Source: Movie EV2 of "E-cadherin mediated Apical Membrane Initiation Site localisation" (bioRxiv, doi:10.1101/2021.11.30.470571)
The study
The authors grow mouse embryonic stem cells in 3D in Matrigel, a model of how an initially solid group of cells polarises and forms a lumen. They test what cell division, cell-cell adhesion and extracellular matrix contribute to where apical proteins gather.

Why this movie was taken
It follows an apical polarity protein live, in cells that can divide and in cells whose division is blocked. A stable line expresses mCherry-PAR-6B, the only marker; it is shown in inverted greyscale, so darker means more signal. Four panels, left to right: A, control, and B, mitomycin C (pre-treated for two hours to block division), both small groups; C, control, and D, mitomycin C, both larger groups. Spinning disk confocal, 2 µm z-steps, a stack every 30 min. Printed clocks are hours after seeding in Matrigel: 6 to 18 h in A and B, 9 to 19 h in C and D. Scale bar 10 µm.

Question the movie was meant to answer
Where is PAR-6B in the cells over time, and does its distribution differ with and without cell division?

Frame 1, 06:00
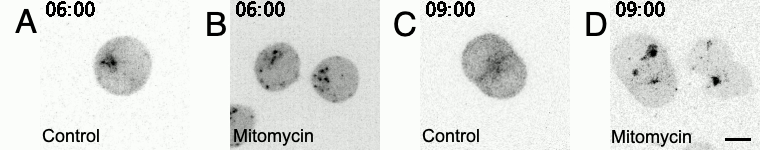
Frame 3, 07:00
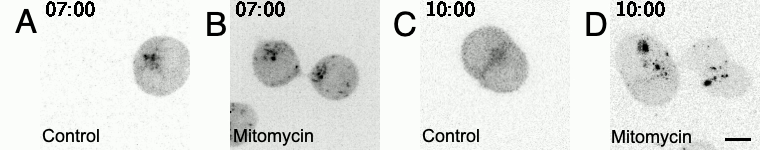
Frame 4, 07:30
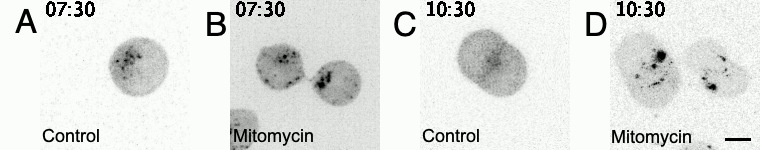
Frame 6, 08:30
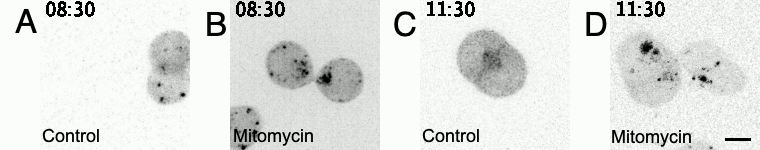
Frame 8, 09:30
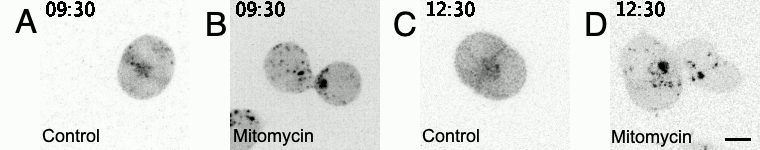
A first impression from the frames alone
One division-blocked cell holds PAR-6B on its facing side before any visible contact and keeps it there while contact comes and goes. Seen: this cell's puncta lie on the side toward its neighbour at 06:00 across a clear gap. They stay there through a fine link at 07:30, loss of the link at 08:00, a touch at 08:30, a gap at 09:00 and firmer contact by 10:30. The neighbour's puncta are more scattered and become mostly contact-facing only by 10:30. Known: contact and matrix are the expected positional cues. Inference: a pre-existing polarity axis (centrosome or Golgi side, or remnant of an earlier division) may decide where the cell reaches out, so PAR-6B could lead contact rather than follow it. The pair would then be a leader and a follower. With one pair, chance orientation or an old bridge is possible.

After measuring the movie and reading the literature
Polarity cluster faces neighbour; thread soon visible
In one pair of division-blocked stem cells, one cell's PAR-6B faces its neighbour in all ten frames examined, but a thin thread joins the cells from the second frame and perhaps the first, so the movie cannot show that polarity came before contact.

The test that would settle this cannot be run: nothing was filmed before 06:00 and no membrane, midbody or centrosome marker is present. The case is one cell in one pair.

Mouse stem cells stopped from dividing still gather the apical protein PAR-6B where they touch. The first reader saw one cell's PAR-6B facing its neighbour while the two looked separate, and asked whether polarity might lead contact.

The orientation is real. The right cell's cluster points within 10 degrees of its neighbour in 8 of 10 frames and within 24 in all ten; at least 94% of its punctate signal lies in the facing half. Frames 1-3 do not depend on threshold. The left cell's cluster begins 136-141 degrees away and faces the neighbour by 08:00-08:30.

The clear gap is not established. A thin thread joins the cells in 3 of 3 frames from 06:30 to 07:30, against a null of edge halo plus real noise (15.5, 18.0, 27.0 against maxima 5.0, 8.5, 10.5), and exceeds a simulated null at 08:00 (18.5 against 17.5). At 06:00 the evidence is mixed: slightly above both nulls (5.5 against 4.5 and 5.0), but not significant in a plain profile (z 1.7). The right cell bulges toward its neighbour at 06:00; the left does not until 07:00, and then only slightly. Contact probably persisted after 06:30, though blur at 09:00 was not modelled.

I prefer an ordinary reading, at about 50%: a thin process links the cells at or soon after the start, and PAR-6B collects on that side as contact broadens. EV1 shows a division-blocked cell making such a process. Against this, the right cell already faced its neighbour when the thread was doubtful, and the left cell's cluster stayed away through 07:00 despite the thread. Chance is the main rival (25%): the one control cell measured also has an off-centre cluster that drifts, and one of two cells would face within 10 degrees about 11% of the time. A division bridge is less likely, since cells were trypsinised and strained and 95.8% did not divide.

It does not generalise: 0 of 2 panel D groups repeat it, and 2 of 5 Appendix S2E examples look similar by eye. The other three movies cannot test it.

Fig 2D prints this pair, thread included, and the text reports puncta of single cells moving to new contacts; the kymograph follows only the left cell. What is left is a description of the right cell in one pair. Polarity leading contact stays possible but unsupported.

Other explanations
1. Chance start, about 25%. For: the single control cell also has an off-centre cluster (vector 0.32-0.44) whose direction drifts about 70 deg over 2 h; either of two cells lies within 10 deg by chance with probability 0.108; 1 of 4 first-frame treated objects is within 45 deg. Against: the right cell stays within 24 deg for ten of ten frames, so chance explains the start, not the hold.
2. Old cytokinetic bridge between sisters, about 10%. For: tip-to-tip thread; about 4% of 96 mitomycin cells divided. Against: cells trypsinised, strained and seeded singly; the left cluster starts away from the thread. Not excluded: no midbody marker.
3. Pre-set centrosome/Golgi axis directs outreach (leader and follower), about 8%. For: right cell faces and bulges at 06:00 while the left does neither; PAR-6B puncta partly overlap Golgi. Against: 06:00 is not securely before contact; n is one cell; 0 of 2 panel D groups repeat it.
4. Imaging artefact creating the orientation, under 1%.
Remainder, about 6%: mixed or unlisted.

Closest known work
Nearest: PMC9753465 (opened, passages), published version of the source. Same system; PAR-6B puncta in single cells relocalise to contacts without division. Left as new: only a measured description of the right cell's early facing and of the thread, in one pair; no new mechanism.
PMC8637150 (opened, passages): HepG2 in Matrigel; suspended single cells unpolarised, Par3/aPKC later at the contact centre; cites single primary hepatocytes polarising on matrix plus immobilised cadherin. Differs: hepatic; two cells approaching not followed.
PMC3623869 (opened, passages): zebrafish neural cells polarise by developmental time, also in ectopic sites. Differs: Pard3, tissue context.
PMC3991392 (search abstract only): matrix-driven integrin polarisation of pluripotent cells; multicellular.
PMC5021942 (search abstract only): aPKC/PAR6alpha at the centrosome in migrating cells.
Recalled lead only: the human stem-cell 'apicosome'; the id tried was not in the open collection.

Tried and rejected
The mid-gap profile ignored the halo of two near edges, so I moved to a brightest-path bottleneck against halo plus simulated noise and real noise; a check's negative result at 06:00 is kept as evidence against a thread then. The bottleneck test was not run with real noise at 08:00 and cannot run at 08:30-10:30 because masks merge. The visible 07:30 thread is its positive control (27.0 against null max 10.5). No decoy direction in real cell pixels was tested. Literature searches found no measured pre-contact PAR-6 angle in stem cells. The bottom-left cell of panel B is cropped and under the label, so not measured.

